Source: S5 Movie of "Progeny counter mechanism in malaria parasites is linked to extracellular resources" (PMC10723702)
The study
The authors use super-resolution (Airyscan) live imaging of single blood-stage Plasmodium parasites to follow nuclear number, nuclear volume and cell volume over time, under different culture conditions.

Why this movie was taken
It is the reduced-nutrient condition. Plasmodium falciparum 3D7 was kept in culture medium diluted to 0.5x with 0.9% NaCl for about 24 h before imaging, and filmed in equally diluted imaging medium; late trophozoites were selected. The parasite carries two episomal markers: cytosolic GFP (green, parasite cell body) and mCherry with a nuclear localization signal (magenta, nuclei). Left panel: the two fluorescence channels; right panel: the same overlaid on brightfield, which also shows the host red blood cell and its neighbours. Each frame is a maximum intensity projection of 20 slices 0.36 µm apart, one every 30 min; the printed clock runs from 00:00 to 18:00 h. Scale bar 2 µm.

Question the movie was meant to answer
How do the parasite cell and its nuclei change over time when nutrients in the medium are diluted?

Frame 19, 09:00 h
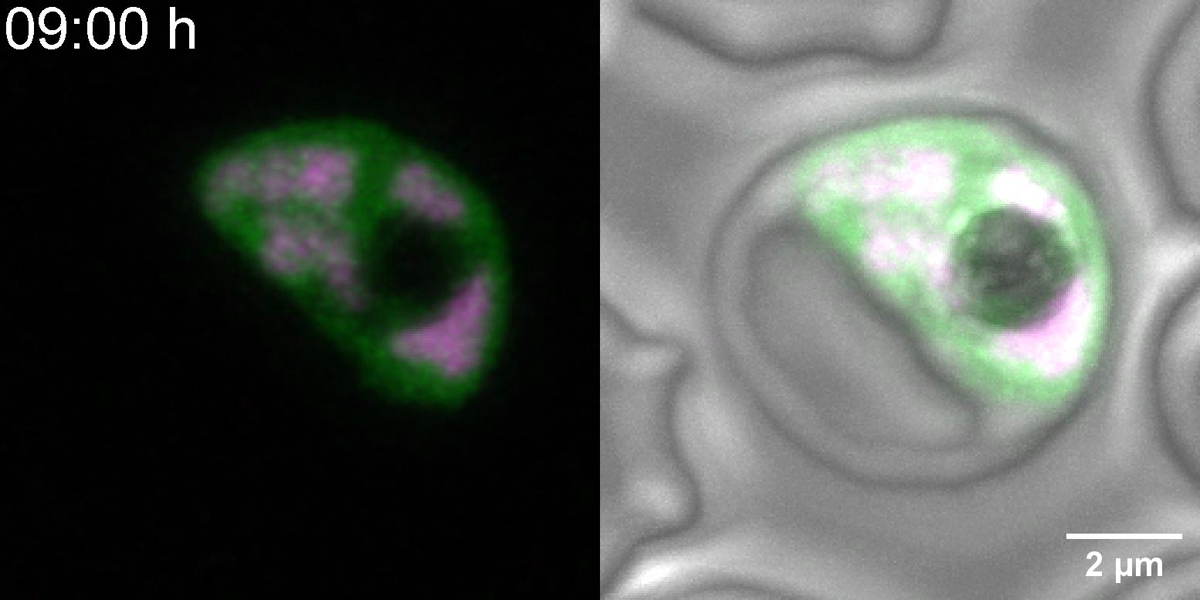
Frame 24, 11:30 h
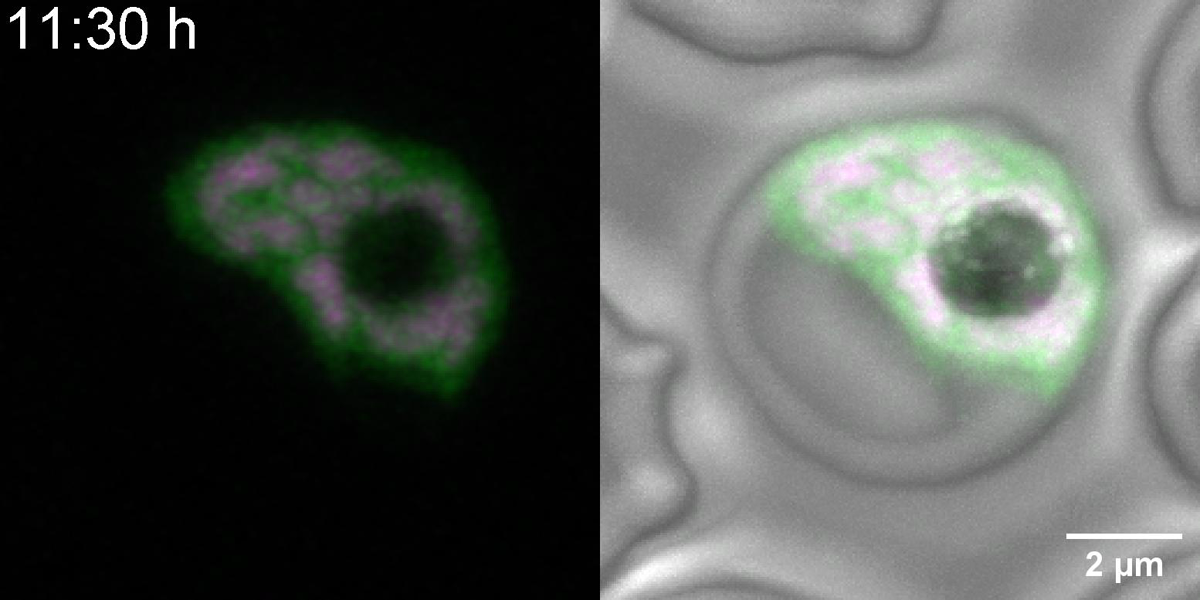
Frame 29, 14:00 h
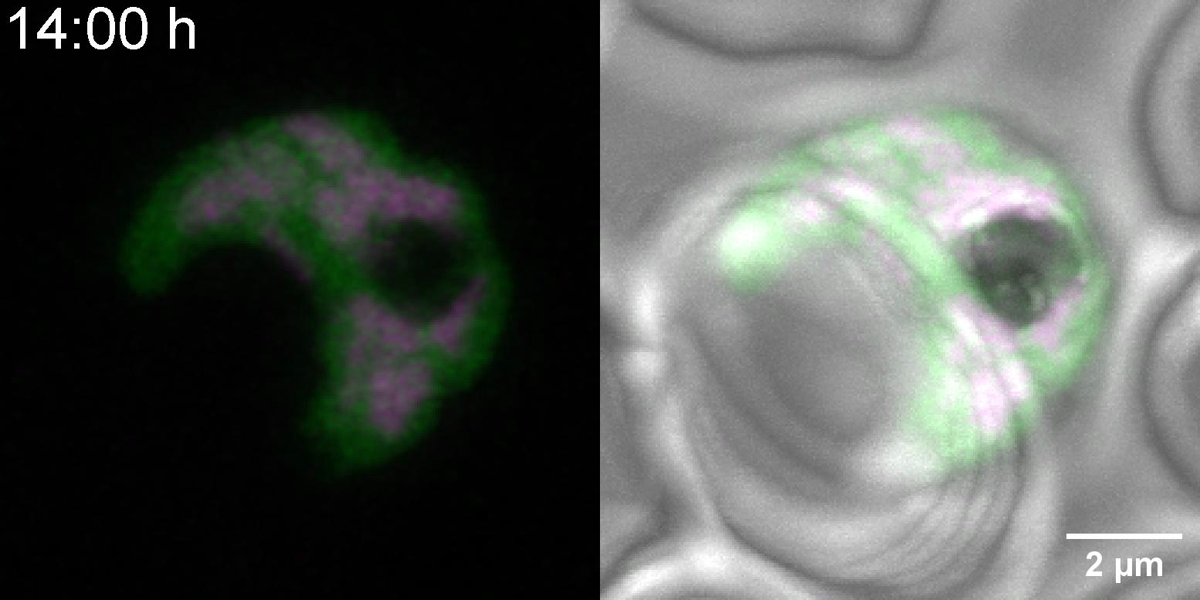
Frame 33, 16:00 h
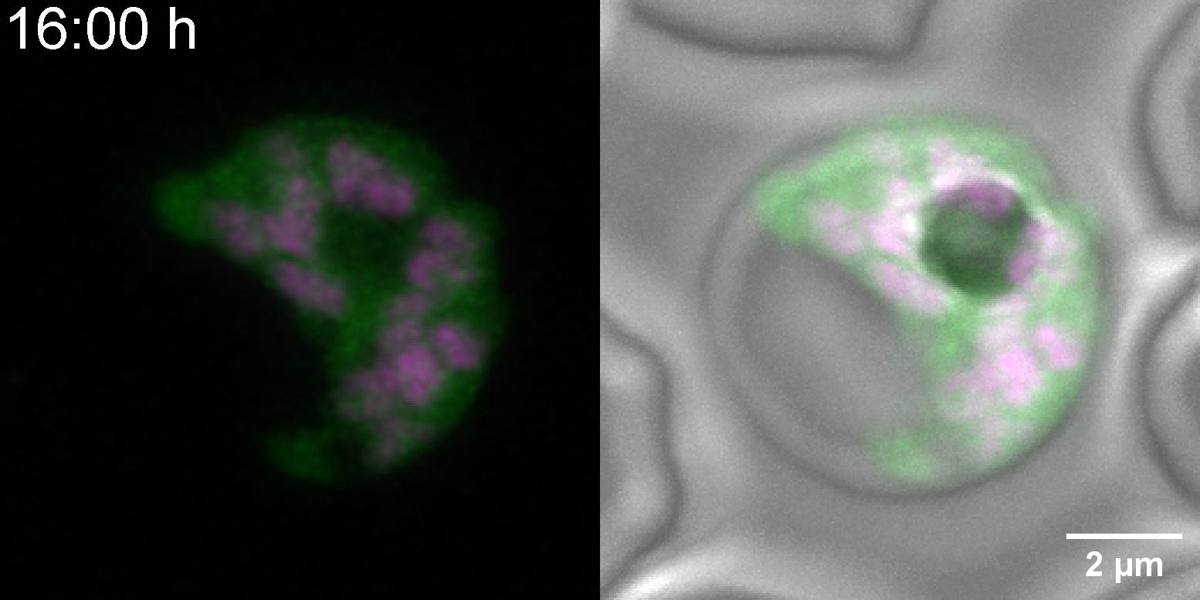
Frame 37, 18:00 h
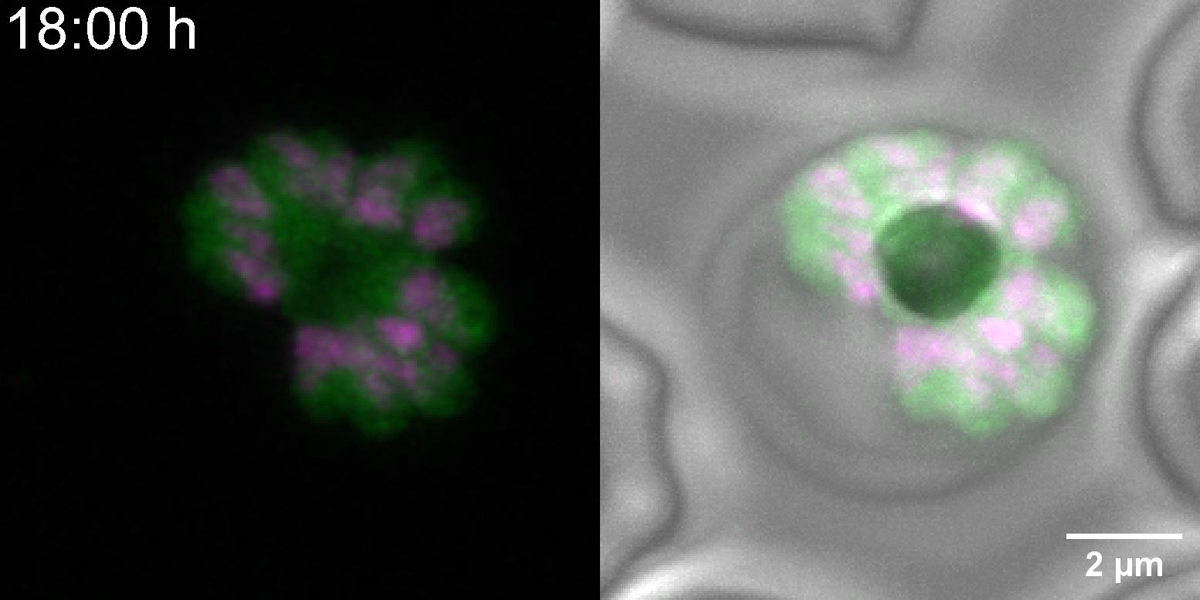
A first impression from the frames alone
The advancing arm repeatedly forms thin prongs or a cup around a GFP-free pocket, possibly engulfing host cytoplasm. Seen: at 10:30 faint thin GFP strands project from this end and flank a dark gap. At 12:00 the same end is notched between two prongs, and by 12:30-13:00 it is a filled, longer arm. At 15:00 the tip curls into a hook, at 15:30 it surrounds a round GFP-free pocket, and at 16:00 only a faint bridge remains there. By 16:30 it is gone. Established: Plasmodium takes up host cytosol through cytostomes and, as reported elsewhere, through larger invaginations. Inference: the arm may advance by thin sheets that fold around host cytoplasm and then fuse or fill. Recurrence at one place makes a chance outline less likely. A projection of a ruffled edge, or a new vacuole, would look similar.

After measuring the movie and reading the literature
Parasite tip briefly surrounds a GFP-free pocket
In one filmed malaria parasite, shortly before it divided into daughter cells, a growing end curled in projection around a GFP-free gap about 0.7 micrometres wide, and the gap was gone an hour later; what it held, and whether anything was swallowed, was not tested.

Two tests this claim needs could not be run: viewing the single z-slices, and marking host cytosol or the vacuole membrane. What follows concerns shape in projection in one cell.

Seen. The firm event is a single late episode. At 15:00 (frame 31) the arm tip carries a hook, open to the lower right. At 15:30 a pocket of 0.40 um2 is surrounded on all sides, with a rim at least 14 grey levels above its centre. At 16:00 a faint bridge remains, and at 16:30 no pocket is found. Closure therefore rests on 1 of 37 frames in 1 cell. Earlier there is a faint, incomplete arc at 10:30 and a notch at 12:00 that is visible by eye but missed by the automatic finder. Apparent rings in frames 27 and 30 did not survive comparison with haze. The early and late gaps are about 0.9 um apart, so "repeatedly at one place" is not shown.

Inferred. The likeliest account, about 0.65, is an irregular schizont margin: a side lobe curls, encloses outside space in projection and is lost when merozoites form. Projection cannot create a gap, so no bright cytoplasm covers it. The 1x-medium movie has prongs before segmentation but no closed pocket (0 of 1), and S7 Fig shows a thin arm in one slice.

Against this reading. All pocket centres exceed mean haze, and those in frames 32-33 exceed its 95th percentile (13.1 vs 10.3; 13.0 vs 11.5). Spill-in could do this, as could a thin roof. By frame 34 the tip holds a nucleus, so a budding cleft is possible. Brightfield in the pocket (142) did not match host cytosol (132), though the channel is contaminated. Half-hourly frames cannot distinguish opening from filling or closure. Engulfment, about 0.12, is thus untested rather than refuted.

The source paper plots volumes, counts and durations for this condition and does not discuss tip shape or host-cytosol uptake. The nearest paper opened describes cytostomal invaginations at mid-segmentation near the food vacuole; another shows tubes from residual body to host cytoplasm. What remains new is a short-lived curling lobe at an arm tip in one live cell. Nothing can be said about nutrient dilution from one cell per condition.

Verdict: a real, brief shape event, of modest interest, with mechanism unknown.

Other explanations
1. Closing cup that engulfs host cytosol (about 0.12). For: open hook then closed ring; the centre excess in 32-33. Against: no dark vacuole at the tip in frame 34; reported mid-segmentation cytostomes lie near the food vacuole. Weakness of this argument: a small or transported vesicle could be missed.
2. Vacuole, lipid body or parasitophorous vacuole bulge (about 0.13). For: frame 32 alone looks round; PV bulges are known in P. knowlesi. Against: open in 31, gone within an hour. Brightfield does not decide: frame 32 pocket 142, lobe 132, host 132; the pocket being brighter than host is, if anything, against plain host cytosol, but the channel is contaminated.
3. Cleft between budding merozoites (about 0.07). For: frame 34 has a similar hole (depth 14.8, 0.16 um2) between forming merozoites, and in 34 the tip does hold a nucleus. Against: the lobe in 31-32 has no visible nucleus.
4. Haze, movement between slices or compression (about 0.03 for frame 32; accepted for frame 27 and for a closed ring in frame 30).

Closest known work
Nearest: PMC7302870 (passages opened): 3D EM of P. falciparum schizonts, with cytostomal invaginations of red cell material as late as mid-segmentation. Same: species, stage, host material indenting the parasite. Differs: fixed cells, collared necks near the food vacuole. Left as new: a lobe at an arm tip that curls and is lost within about an hour in one live cell; its host content is not shown.
PMC11695595 (passages opened): segmented P. falciparum schizont whose residual body joins the red cell cytoplasm by two tubes. Differs: fixed, at the residual body.
PMC6593759 (passages opened): P. knowlesi host-cytoplasm invaginations and PV bulges; no haemoglobin uptake in late schizonts. Differs: species, fixed cells.
PMC11168701: abstract seen only.
Older work on large gulps and 4D shape is recalled, not retrieved; absence from print is not established.

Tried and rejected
Frame 27 as a ring: within haze. Frame 30 as a closed ring: no rim below. Brightfield for contents: inconclusive (red channel carries mCherry; a passing red cell crosses frames 29-31). Automatic notch detection found the frame 32-33 pocket but missed the visible frame-25 notch and the frame-31 hook, so its negatives, including S4, are not counted. First basin run on S4 was swamped by noise and repeated with stronger smoothing. The earlier wording that engulfment is "not supported" was changed to "cannot tell", because the centre excess in frames 32-33 and the 30 min sampling leave it open.

